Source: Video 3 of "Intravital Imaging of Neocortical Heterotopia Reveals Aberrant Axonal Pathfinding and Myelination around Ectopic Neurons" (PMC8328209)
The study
The authors induce layer I heterotopia (clusters of misplaced neurons near the brain surface) in CD1 mice by a needle injection into the cortex during in utero electroporation, then image them after birth through a cranial window.

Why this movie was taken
It compares spontaneous activity of neurons in a heterotopion induced at embryonic day 15 (right, "HETEROTOPIA") with that in adjacent non-injected cortex (left, "LAYERS II/III") in an awake, head-fixed P55 mouse. Green is the calcium sensor GCaMP6f, delivered by AAV at P21-P30 and brighter when calcium rises. Red is tdTomato, from the embryonic electroporation, in some cell bodies and processes. The bottom row is the two-photon time-lapse, taken at 2 Hz, with a clock from 0.0 to 119.5 sec. The top row shows the same fields more clearly and looks the same in the first and last frames; it is probably a static reference image, but this is not stated. No stimulus is mentioned. Scale bar 25 µm.

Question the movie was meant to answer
What does spontaneous calcium activity of individual neurons look like in each of the two regions, and how do the regions compare?

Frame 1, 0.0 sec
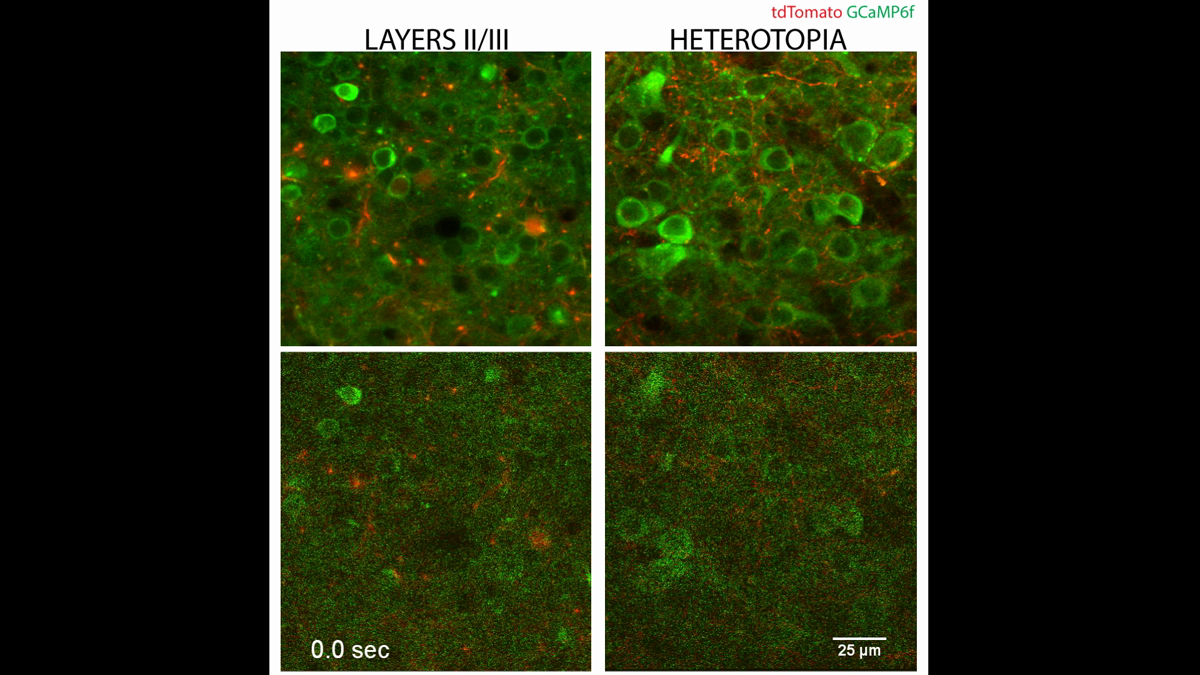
Layer II/III neurons and neurons stranded in a layer I heterotopion are being compared as they fire spontaneously in an awake mouse. When a cortical neuron spikes, voltage-gated channels admit calcium, which binds cytosolic GCaMP6f and brightens the soma. The sensor is known to rise within tens of milliseconds and fade over a few hundred, so at two samples per second bursts should register better than single spikes. The movie asks whether misplaced neurons are active at all, and whether they fire singly or together.

The clearer images show healthy-looking neurons in both regions, with sensor in the cytoplasm around dark, sensor-free nuclei. Several heterotopic somata are larger than those in layers II/III, perhaps reflecting different cell types. tdTomato marks a few layer II/III somata and short processes, but in the heterotopion mainly a mesh of thin, beaded fibres, probably axons, whose origin cannot be seen here.

At time zero most neurons in both regions sit near baseline, barely above the neuropil. One layer II/III neuron stands out, and a few heterotopic somata glow faintly. These cells are also bright in the reference, so strong sensor expression or raised resting calcium could explain them as well as firing; only changes over time will tell.

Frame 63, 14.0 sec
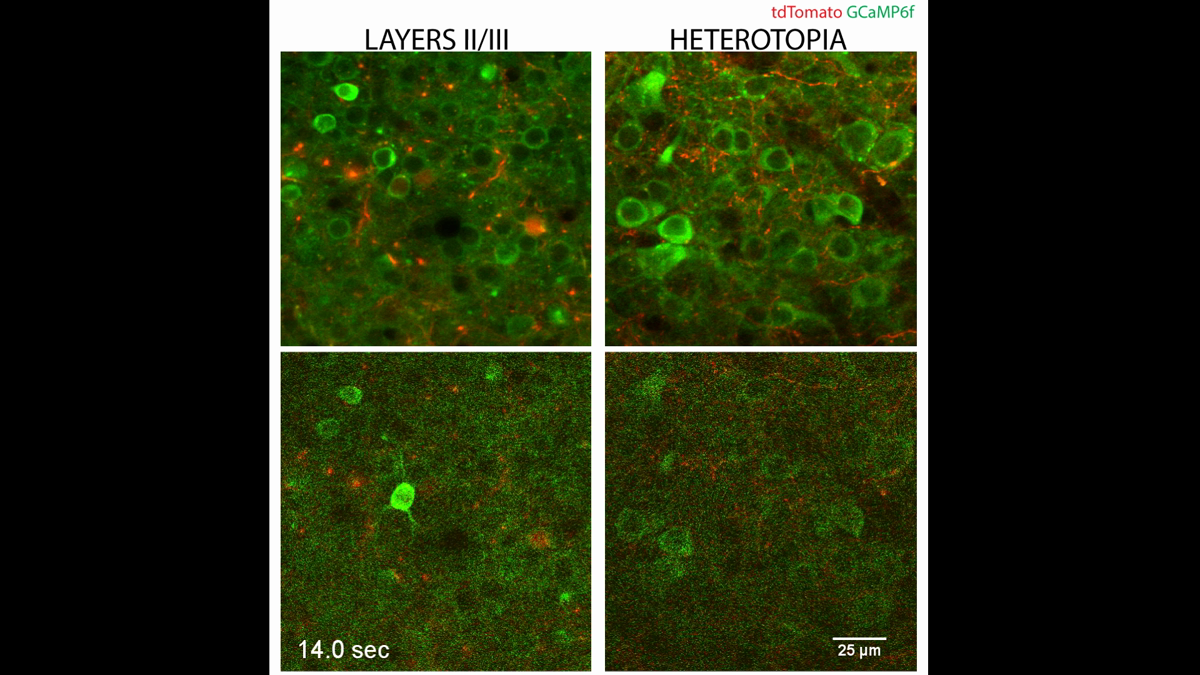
A single layer II/III neuron has fired strongly, probably in a burst. Its soma is a faint ring at 12.0-13.0 sec, clearer at 13.5 sec and intensely bright at 14.0 sec, when calcium-bound GCaMP6f also outlines its proximal processes. That fits back-propagating spikes opening dendritic calcium channels, though the sensor cannot count spikes. In the reference this cell also carries weak tdTomato, so it was probably labelled by the embryonic electroporation. An adjacent neuron fired alone at 2.5 sec and peaked again at 12.5 sec while this cell was already rising, then cleared, so their activity overlaps without their main peaks coinciding. A bright edge spot and the diffuse neuropil rise from 13.5 sec, so more local input may be arriving.

The heterotopion is active too. At 4.5 sec a soma and its attached process brighten near the middle of the cluster, and by 5.0 sec one of a touching pair of somata beside it forms an even clearer ring. Both fade over the next two seconds. Half a second is too coarse to tell a relay from shared drive. So far somatic activity is sparse in both regions. The layer II/III neuron that stood out at the start stays fairly steady, favouring high expression or resting calcium over bursting.

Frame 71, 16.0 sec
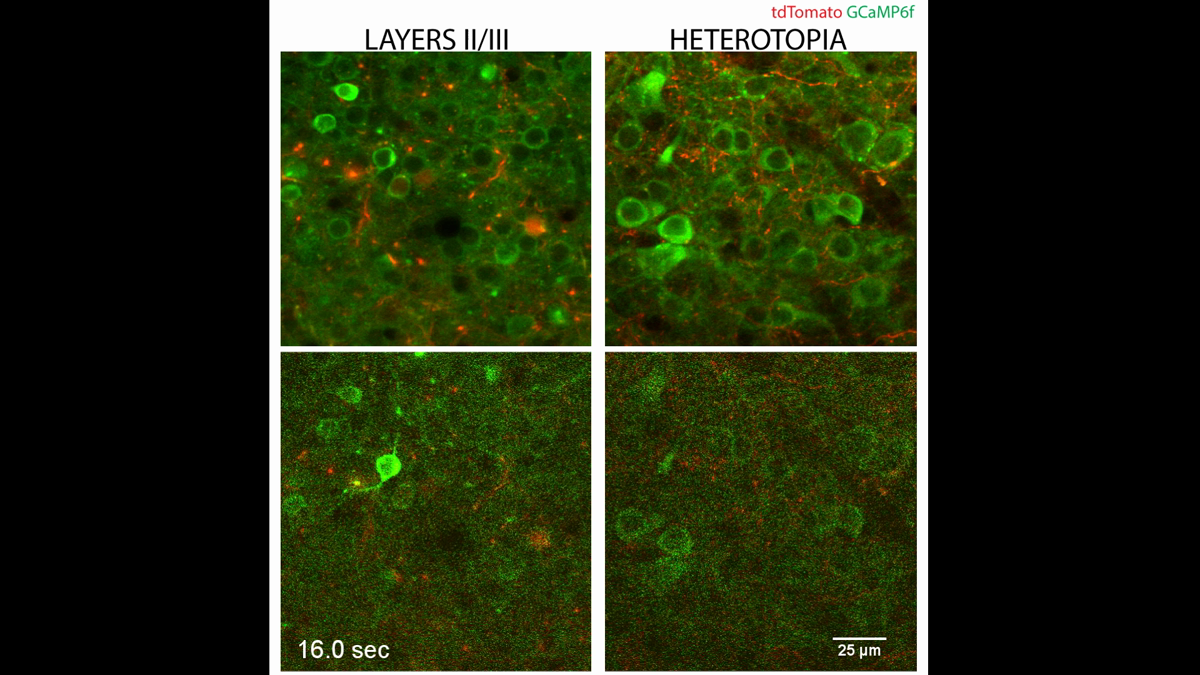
The layer II/III neuron that fired at 14.0 sec is clearing its calcium just as an adjacent neuron, about 15 µm away, produces its own large transient. The first soma falls below half its peak by 15.0 sec and is faint now. Extrusion and reuptake by calcium pumps and exchangers probably drive this fall. It is slower than GCaMP6f's usual decay after one spike, supporting a burst. The second neuron is only a weak ring at 15.5 sec, then jumps to intense brightness within one sample, outlining two processes. Their peaks are two seconds apart, too long for a direct synaptic relay.

Both neurons fire within a broad neuropil rise that builds from 13.5 sec, peaks at 14.5-15.0 sec about a quarter above baseline, and is subsiding now. Neuropil pools calcium from axons and dendrites too thin to resolve, so raised local input shared by both cells is a plausible cause. At 15.5 sec thin neurites without a visible parent soma also brighten, one apparently continuous with a tdTomato-positive process, then fade. They could be dendrites of active cells outside this plane.

Heterotopic neurons show no clear transient over these two seconds, too brief a silence to indicate lower activity.

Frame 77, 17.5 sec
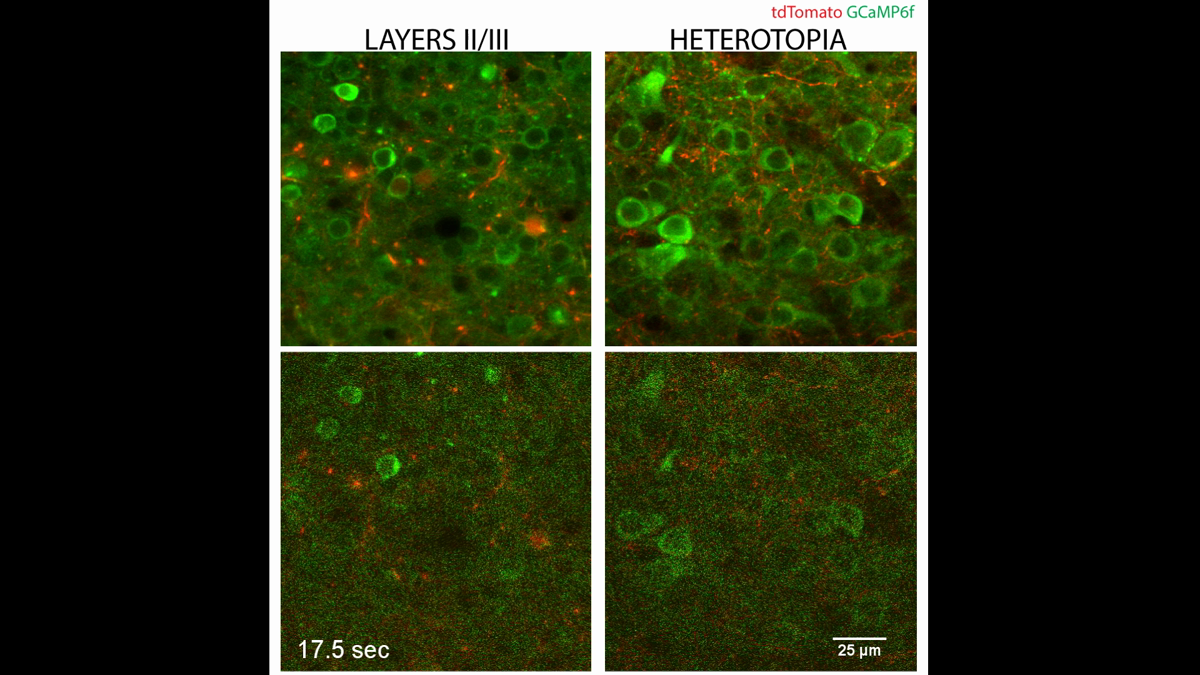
The second layer II/III neuron is now clearing its calcium, and no neighbour takes over as the first cell's decline did. Its thin processes lose signal first, mostly gone by 16.5 sec while the soma is still bright. The soma then dims to a ring by 17.0 sec and a weaker ring at 17.5 sec. Thin neurites have more membrane per volume, so pumps and exchangers there probably empty them sooner, although a dimmer signal also sinks into the noise earlier. Nearby somata keep their brightness, so a focus shift is unlikely to explain the fall.

The last glow sits in a crescent on one side, where the reference also shows brighter cytoplasm beside the nucleus, so it probably reflects sensor distribution rather than a local calcium source. A decline lasting over a second again suggests several spikes.

The neuron that fired at 14.0 sec stays quiet, and heterotopic neurons show no transient beyond frame-to-frame flicker.

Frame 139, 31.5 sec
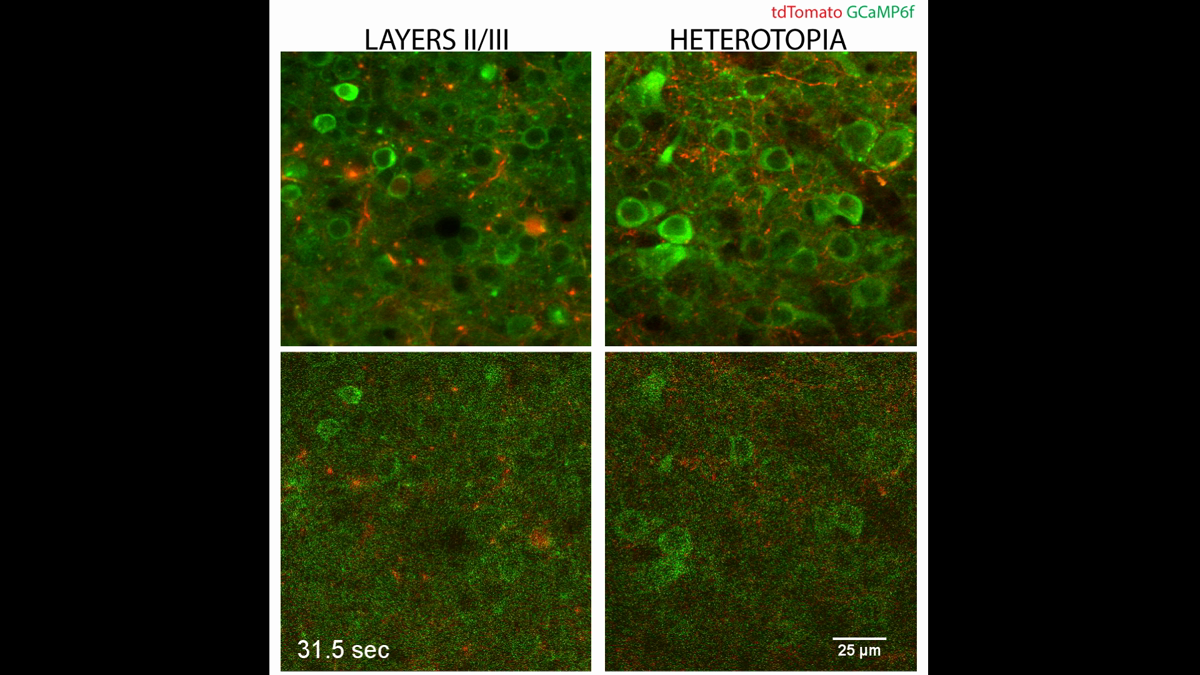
Heterotopic neurons are now clearly active, firing in turn while fine fibres around them take up calcium together. A soma below the cluster's centre is a bright ring at 22.0-22.5 sec, lost by 23.0 sec and back at 27.0-28.0 sec. From 26.5 sec the triangular, pyramidal-like neuron that fired at 4.5 sec lights up again along a bending process more than 50 µm long, probably a dendrite flooded by back-propagating spikes. It rebounds at 29.5 sec and is gone only by 31.5 sec, so it probably fired repeatedly.

Beads in the upper cluster and along the rims of the large edge pair brighten from about 20 sec and peak at 27.0 sec. They follow the rims rather than filling the cells, so they are probably boutons or fine dendrites sharing an input. tdTomato structures stay equally sharp, arguing against a focus shift. At 30.0-31.5 sec other somata flash one after another, including the cell beneath the brightest-expressing neuron at 31.0 sec and one of the touching pair at 31.5 sec.

The second layer II/III neuron fired again at 18.5 sec, almost as strongly as at 16.0 sec, which explains its lingering glow at 19.5 sec. It is active again at 27.0 and 30.5 sec, while its earlier partner stays quiet.

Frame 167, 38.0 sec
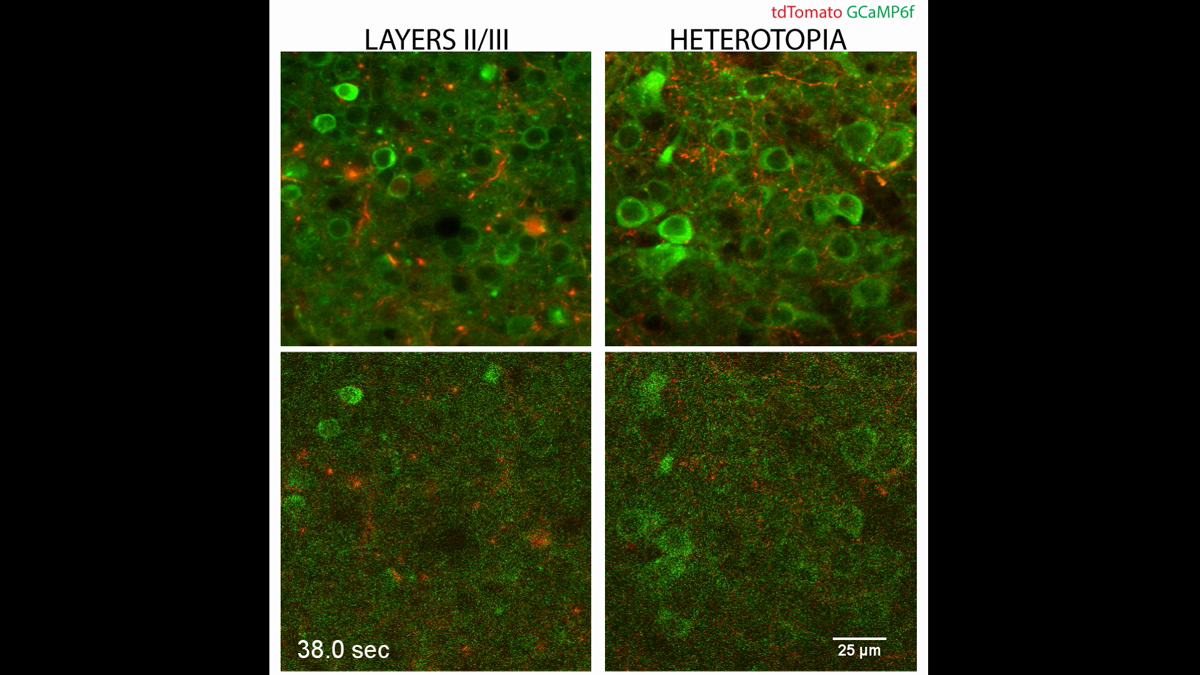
The second layer II/III neuron has fired strongly again, within a period of raised local activity. Its soma is a modest ring at 32.0-33.0 sec, weaker at 33.5 sec, intensely bright at 35.0 sec and a weak ring by 36.0 sec; by 38.0 sec it is nearly lost. The fast fall suggests a compact burst followed by pump and exchanger clearance. Such repeated firing may reflect stronger excitatory input or higher excitability. Its earlier partner shows no transient, which argues against the two being reliably coupled. The neuropil rises at 32.0 sec, and an edge soma brightens with it and stays raised through 38.0 sec, a slower pattern that sustained spiking could produce.

Heterotopic neurons give brief, separate events. A small soma or process at the cluster's corner flashes for one sample at 32.0 sec, and a previously quiet soma below the centre forms a clear ring at 34.0 sec and fades within a second. The paired soma that lit up at 31.5 sec returns to baseline by 33.0 sec. At 38.0 sec beads along the large edge pair are modestly raised, and a soma below the brightest cluster forms a faint ring. No cluster-wide synchrony is visible.

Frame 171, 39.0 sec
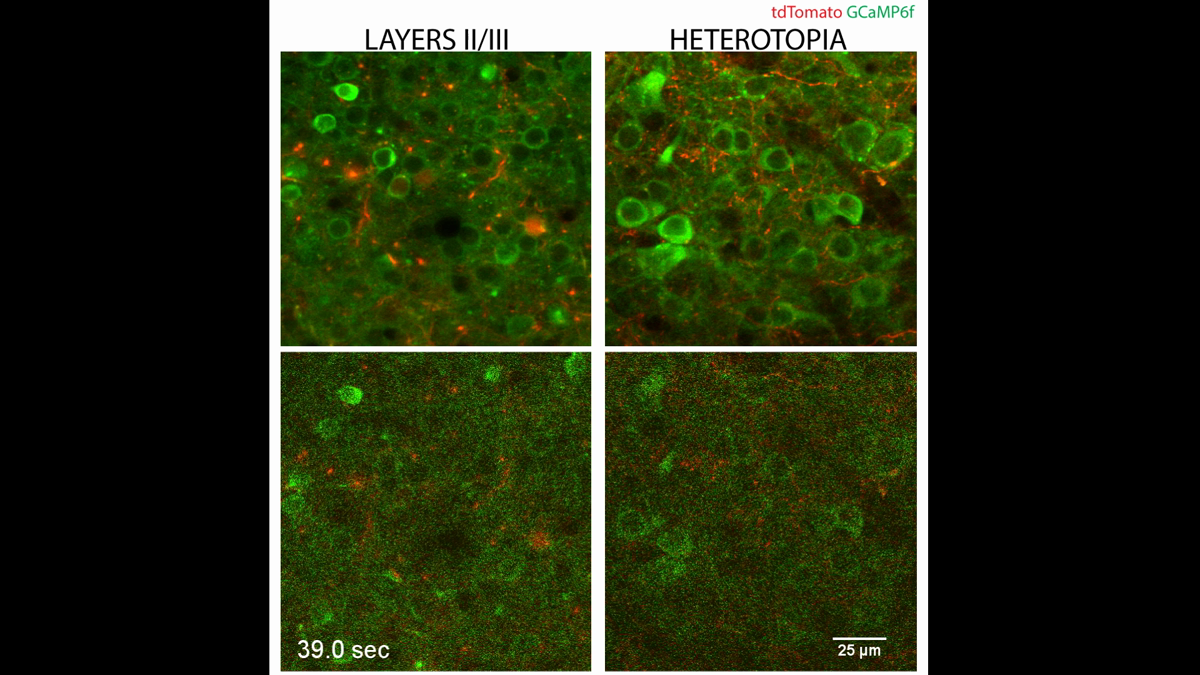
A different set of layer II/III elements is now active, while the neurons that fired earlier stay quiet. At the field's edge, a soma indistinct at 38.0 sec and barely raised at 38.5 sec is clearly bright at 39.0 sec, suggesting spike-driven calcium entry within the last sample. Several small spots and short processes deeper in the field also brighten, some from 38.5 sec, and the diffuse neuropil rises by about a tenth. Neuropil signal pools calcium in axons and dendrites too thin to resolve, so this probably reflects a brief rise in local input that brings few somata here to fire. The soma visible since the start also climbs, while its bright neighbour and the tdTomato structures do not change, so a focus shift is an unlikely explanation.

The heterotopion shows no matching rise. Beads along its large edge pair dim, and the soma below the brightest cluster, a ring at 38.0 sec, is weaker at 38.5 sec and lost now: a small transient, complete within about a second. Whether the two fields were recorded simultaneously is not stated, so this difference says nothing about their coupling.

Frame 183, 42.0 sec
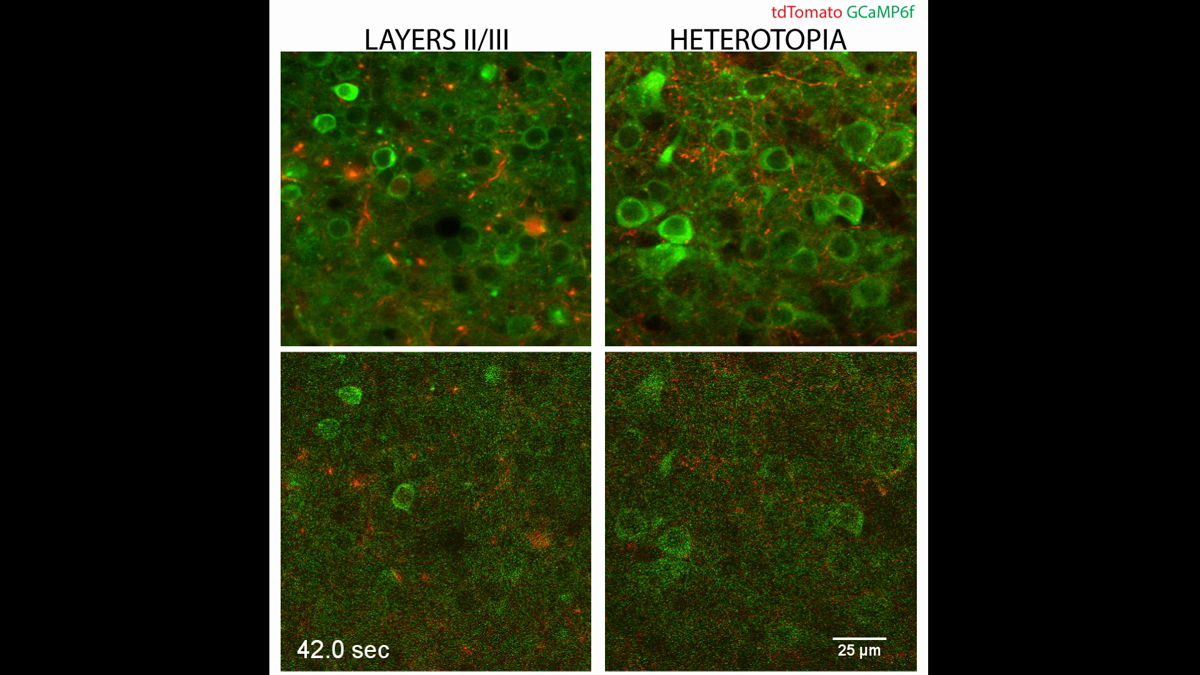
The layer II/III neuron that fired at 14.0 sec is active again, its first clear transient since then. Its soma is a faint ring at 40.5 sec, clearer at 41.0 sec, brightest at 41.5 sec and already dimming at 42.0 sec. GCaMP6f rises far faster than this after a spike, so the stepwise climb probably reflects several spikes spread over about a second, each adding calcium before the last is cleared. The peak is weaker than at 14.0 sec and outlines no long processes, suggesting fewer spikes. Its earlier partner stays quiet, again arguing against reliable coupling.

The edge neuron peaks at 39.5 sec, falls at 40.0 sec and is lost by 40.5 sec, a compact event. The neuropil stays raised until 40.5 sec, when this neuron begins to climb, and subsides by 41.5-42.0 sec, while a thin neurite at 40.5 sec and a bright edge spot at 41.0 sec flash briefly. The same local input may therefore have helped recruit the neuron late. Heterotopic neurons show no transient beyond flicker.

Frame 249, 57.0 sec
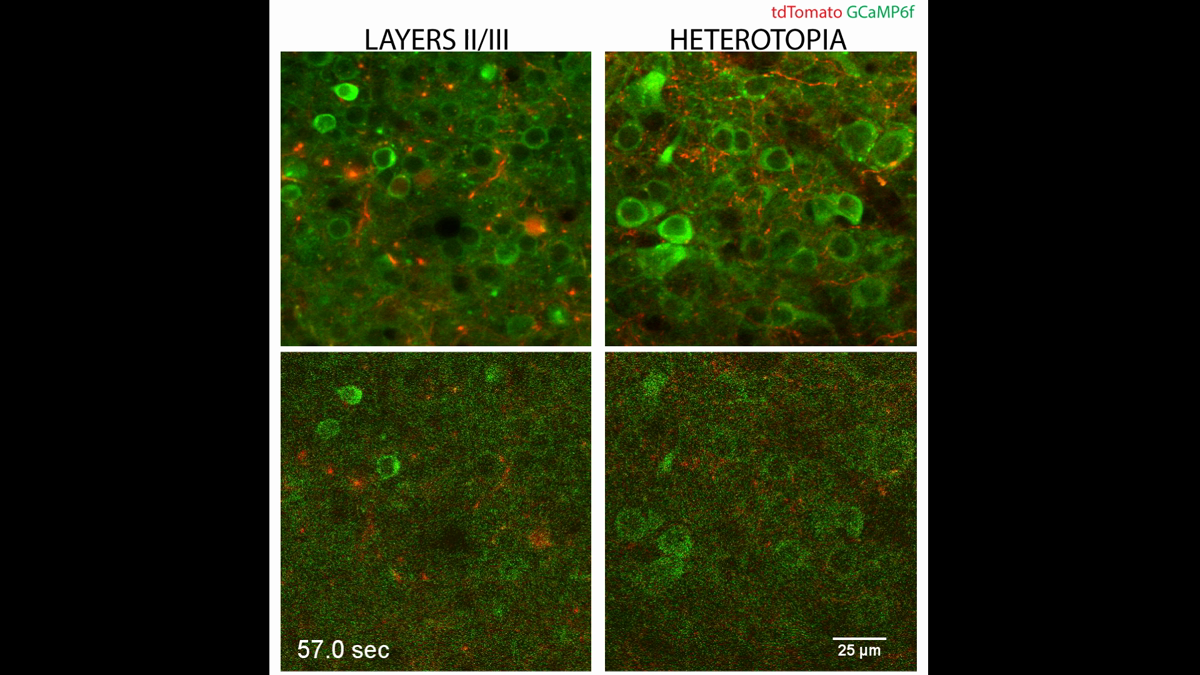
Heterotopic neurons have gone through a run of events ending in the strongest firing yet of one strongly expressing cell. The cell beneath the brightest-expressing neuron flares at 46.0 sec, a central soma forms a ring at 46.5 sec and one of the touching pair at 47.0 sec while its partner barely changes. The large soma at the cluster's corner then peaks at 47.5 sec, more than doubling its contrast and outlining a process, and stays raised until 49.0 sec, probably from repeated spikes. Beads in the upper cluster and on the rims of the large edge pair light up at 44.0, 46.0-47.0, 51.5 and 54.5 sec. tdTomato structures do not change, so shared fibre activity is likelier than a focus shift. A previously quiet soma is a clear ring only at 54.5 sec. Neighbours fire within seconds of each other, but there is no cluster-wide discharge.

In layers II/III, the neuron that peaked at 41.5 sec has cleared its calcium by 44.5 sec. Its recurrently active neighbour peaks at 49.0 sec, clears within a second, fires again at 56.0 sec and is still a ring now. The first neuron forms a faint ring over 55-57 sec, so here the two are weakly active together. At 54.5 sec a soma at the field's edge also lights up with a thin process, then is lost by 56.0 sec.

